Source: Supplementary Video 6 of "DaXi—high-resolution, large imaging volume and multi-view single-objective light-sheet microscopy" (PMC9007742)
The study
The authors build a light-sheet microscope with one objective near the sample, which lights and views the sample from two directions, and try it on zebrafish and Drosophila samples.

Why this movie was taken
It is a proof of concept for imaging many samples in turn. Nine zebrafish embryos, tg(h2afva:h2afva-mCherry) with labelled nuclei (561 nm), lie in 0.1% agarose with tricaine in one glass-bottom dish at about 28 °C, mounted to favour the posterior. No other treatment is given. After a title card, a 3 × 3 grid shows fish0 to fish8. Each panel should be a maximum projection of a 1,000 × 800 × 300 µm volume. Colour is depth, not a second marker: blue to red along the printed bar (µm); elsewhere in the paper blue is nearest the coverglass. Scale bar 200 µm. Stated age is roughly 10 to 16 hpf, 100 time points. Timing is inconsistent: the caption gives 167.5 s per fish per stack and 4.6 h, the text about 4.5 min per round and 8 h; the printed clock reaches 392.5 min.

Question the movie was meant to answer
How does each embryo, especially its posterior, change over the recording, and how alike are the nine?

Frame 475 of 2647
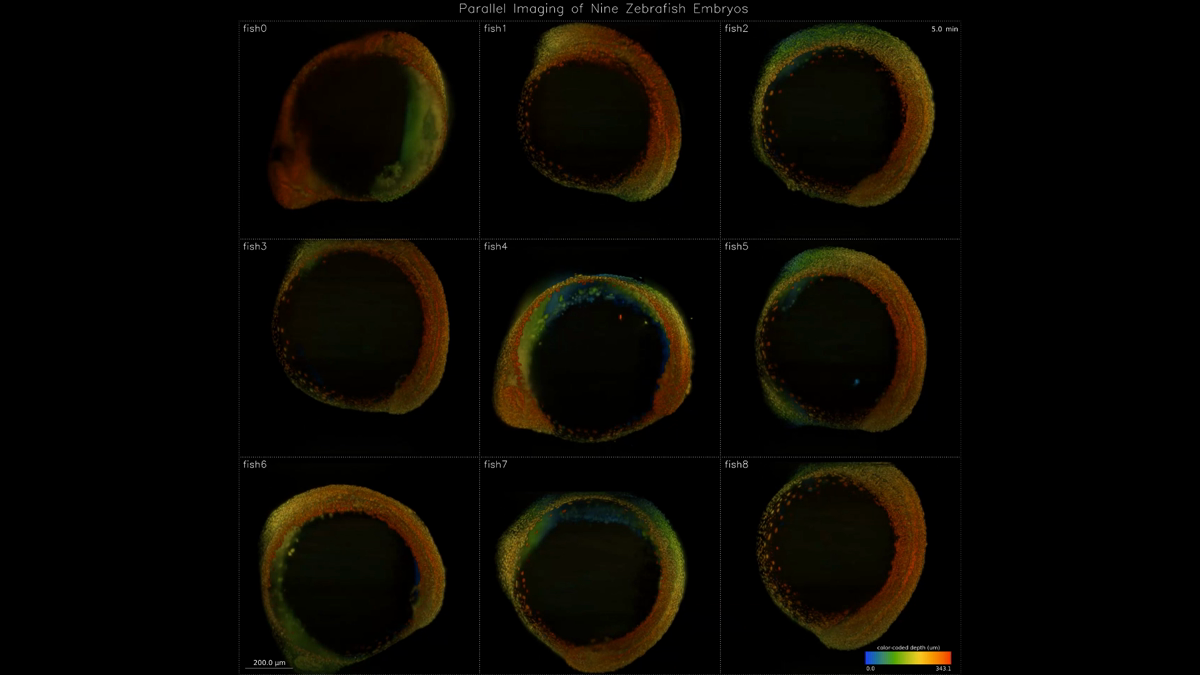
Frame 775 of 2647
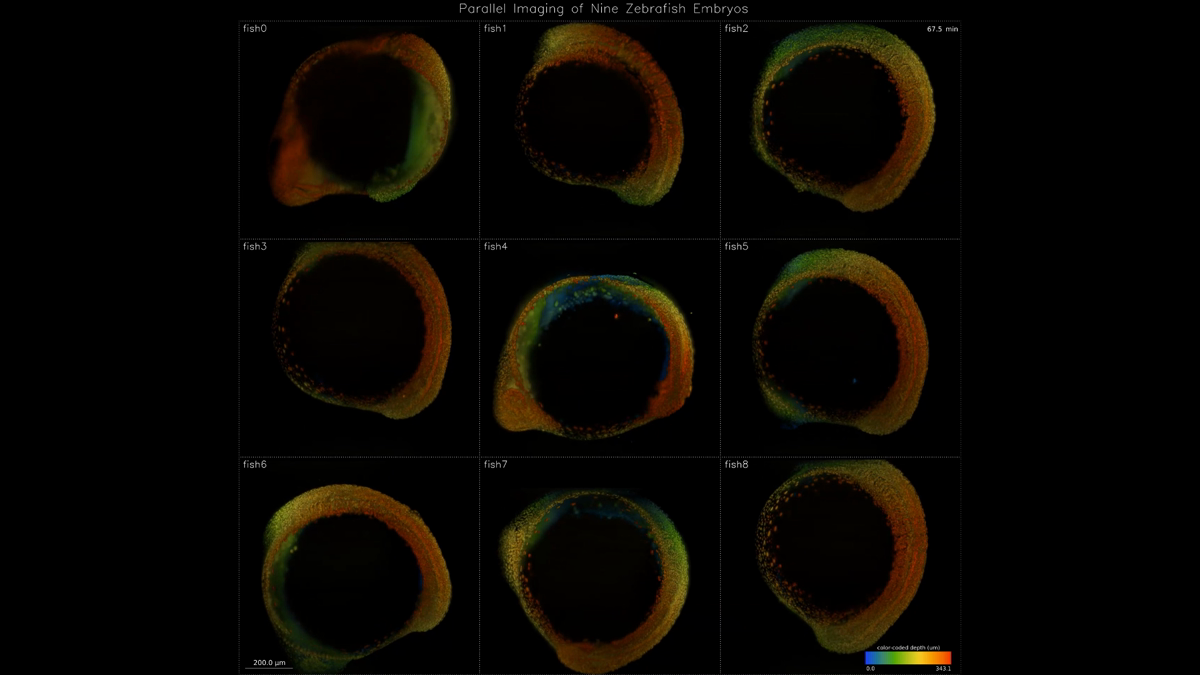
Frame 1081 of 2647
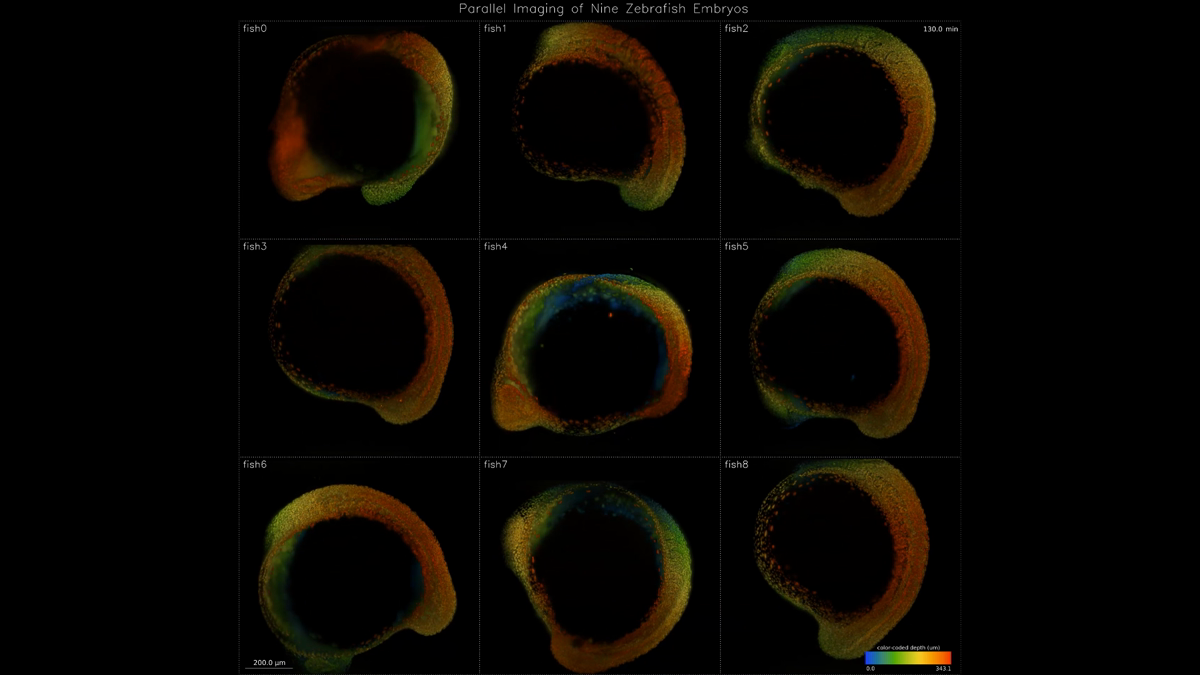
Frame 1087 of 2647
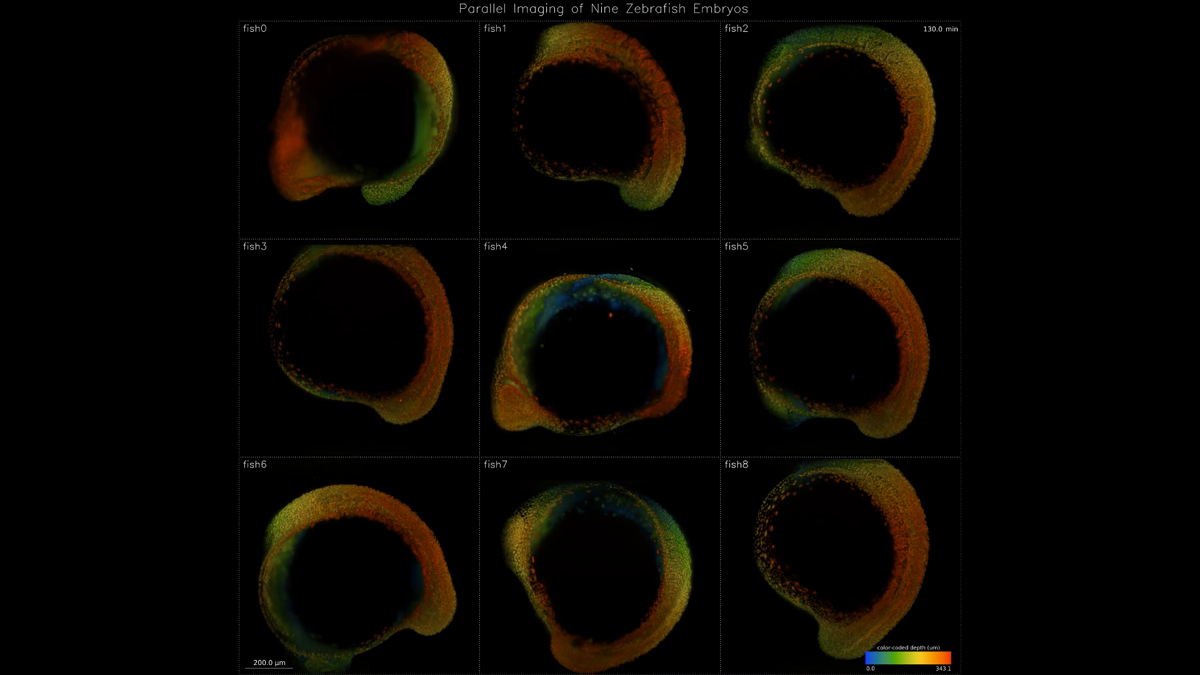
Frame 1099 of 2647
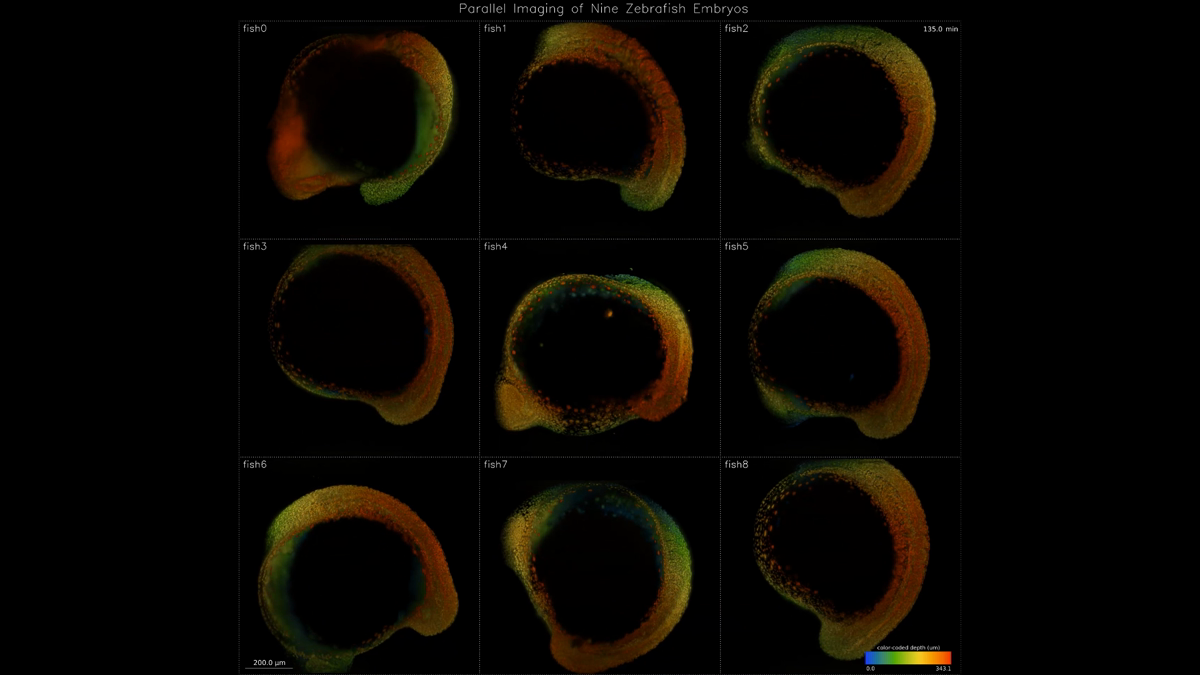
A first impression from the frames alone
Yolk indents beneath the tail base while the tail tip hardly advances and somites slide toward the head. Seen: the ventral notch deepens steadily while the bud tip gains only tens of micrometres, and the notes record fish1 and fish2 somites moving headward. Established: notochord and presomitic mesoderm lengthen the axis. Inference: tail separation may need the yolk cell or its covering sheet to constrict locally, rather than the tail simply growing off a passive yolk. Headward sliding also means tip position badly underestimates elongation. A passive explanation remains open: a lengthening axis wrapped around a sphere could pull the yolk into a bean shape.

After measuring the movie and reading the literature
Yolk dents inward as the tail lifts off
As the zebrafish tail bud starts to lift off the yolk, the yolk outline beneath it moves inward in all five embryos measured, clearly farther than the bud moves outward in three of them; this is the known stage of tail eversion, and the movie cannot say what force makes the dent.

The tests that would decide mechanism, 3D contours, cutting the yolk cortex and ablating the notochord, cannot be run on this movie, so any cause for the dent is untested.

As the zebrafish tail bud begins to leave the yolk, a crease forms on its ventral side. The first reader saw it deepen while the tip scarcely advanced and somites slid headward, and proposed local constriction of the yolk.

The crease is real. Its apex moved inward 57 to 104 um in 5 of 5 fish measured (fish1, 2, 3, 5, 8) between frames 476 and 1351, while the bud moved outward 48 to 64 um. The inward movement clearly exceeds the outward one in 3 of 5 and about equals it in 2. It is smooth, insensitive to mask threshold, and ends before the jump at frame 1363. The far side of the yolk moves outward, as if yolk were displaced; volume was not measured. Supplementary Videos 3 and 5 show the same crease by eye.

The somite slide is not general. Trunk pattern moved headward by up to 8 degrees in fish1 and fish2, but mostly tailward, by up to about 11 degrees, in fish3 and fish5; fish8 hardly moved. From -55 to +25 degrees the trunk stretched in 5 of 5, though fish8 shows none if measured to +45 and fish3 may contain a tracking slip. The authors register time points by phase correlation. Headward sliding is best read as lengthening plus body rotation in a stabilised frame, an inference. The caution that tip position underestimates elongation is sound, but slide direction carries no message about the yolk.

Does the yolk constrict? The movie cannot tell. In favour, the dent exceeds bud rise in 3 of 5, and later yolk-surface nuclei stream near the notch at about 20 um/h in 2 of 3 fish tracked and crowd into an aligned band in Video 5. Against, fish4 shows little streaming, dragged cells would look alike, and there is no membrane or actomyosin signal. Deeper notches did not go with more trunk stretch, but n=5 in 2D cannot reject a passive cause.

The source paper prints the notch in Fig. 5c for fish 1, 3 and 8 without remark. The event is textbook tail protrusion and eversion, described after Kanki and Ho in PMC2231375; PMC5773182 already points to presumptive epidermis as well as notochord from the eversion stage. Eight searches showed no paper that measures yolk indentation against bud rise, but older yolk-extension literature was not opened. The observation is ordinary, and the mechanism remains an untested idea.

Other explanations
(a) Active local constriction of the yolk cell or its covering sheet (about 30% that it contributes). For: inward movement exceeds bud rise in 3 of 5; later (frames 1376-2036) yolk-surface nuclei near the notch stream at about 20 um/h in 2 of 3 fish tracked, tailward in fish2 and mostly dorsally in fish6; Video 5 shows crowded, elongated, aligned nuclei in a band at the notch by 294-349 min. Against: fish4, the third tracked, shows little streaming; fitted velocity gradients are small, and the fit showed no clear net convergence in fish2 or fish6; cells dragged round by the tail base would look alike; no membrane, actin or myosin channel and no cut; these signs come mostly after the claimed window. 
(b) Passive bean-shaping by a lengthening axis on a sphere (about 60% as main cause). For: stretch from -55 to +25 degrees in 5 of 5, outward movement elsewhere, area not falling in 4 of 4 usable fish. Against: no positive link between stretch and notch depth (n=5); fish8 has the deepest notch and the least stretch, none if measured to +45 degrees. 
(c) Tilt or re-registration artefact (about 5% as whole cause of the notch). Against: smooth, five fish, two other movies. It may explain much of the slide direction and some lack of tip travel; tilt was not measured in 3D. 
(d) Abnormal embryos (under 5%): the paper says all developed normally.

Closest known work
PMC2231375 (nearest; passages opened): cites Kanki and Ho 1997 for tailbud extension, protrusion and eversion, growth away from the yolk; N-cadherin mutants fail in eversion; names notochord extension along the yolk ball as a contributing force. Same process; the passages read do not measure yolk contour against bud position. All that is left as new here is a small 2D measurement in five embryos. 
PMC5773182 (passages opened): the tailbud everts at 15-16 somites and the body straightens; yap1;wwtr1 double mutants stay curved; notochord defects explain only part, pointing to presumptive epidermis. Closest to the idea that the covering sheet matters; not a yolk-constriction test. 
PMC11845790 (passages opened): flows before eversion, tailbud moving along the yolk surface; says the yolk surface gives some mechanical support before eversion; no yolk indentation measured in the passages read. 
PMC8327291 (passages opened): notochord expansion elongates segmented tissue; anterior notochord movement after ablation; post-tailbud stages, later than here. 
Kimmel et al. 1995 staging and work on the yolk extension are recalled only, not opened.

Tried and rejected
Convex-hull notch depth: good before the tail curls, but fails late (tail touches yolk), in fish6 (scale bar) and in fish0/7 (broken outlines), so replaced by polar radii. Lab-frame somite motion as evidence of general headward transport: rejected, since fish3 and fish5 move mostly tailward. Rates across frame 1363: rejected, several panels jump. Video 3 outline measurement: segmentation broke, no number used. Nuclear tracking as a test of sheet contraction: flow differs among fish2, 4 and 6, gradients are small, bright tissue is excluded, two nuclear layers mix in the projection, and no positive control for this tracking was run; suggestive only. Stretch-versus-notch rank test: n=5, 2D, inconclusive. Whole-outline area as yolk volume: rejected, it includes the body and is cropped.

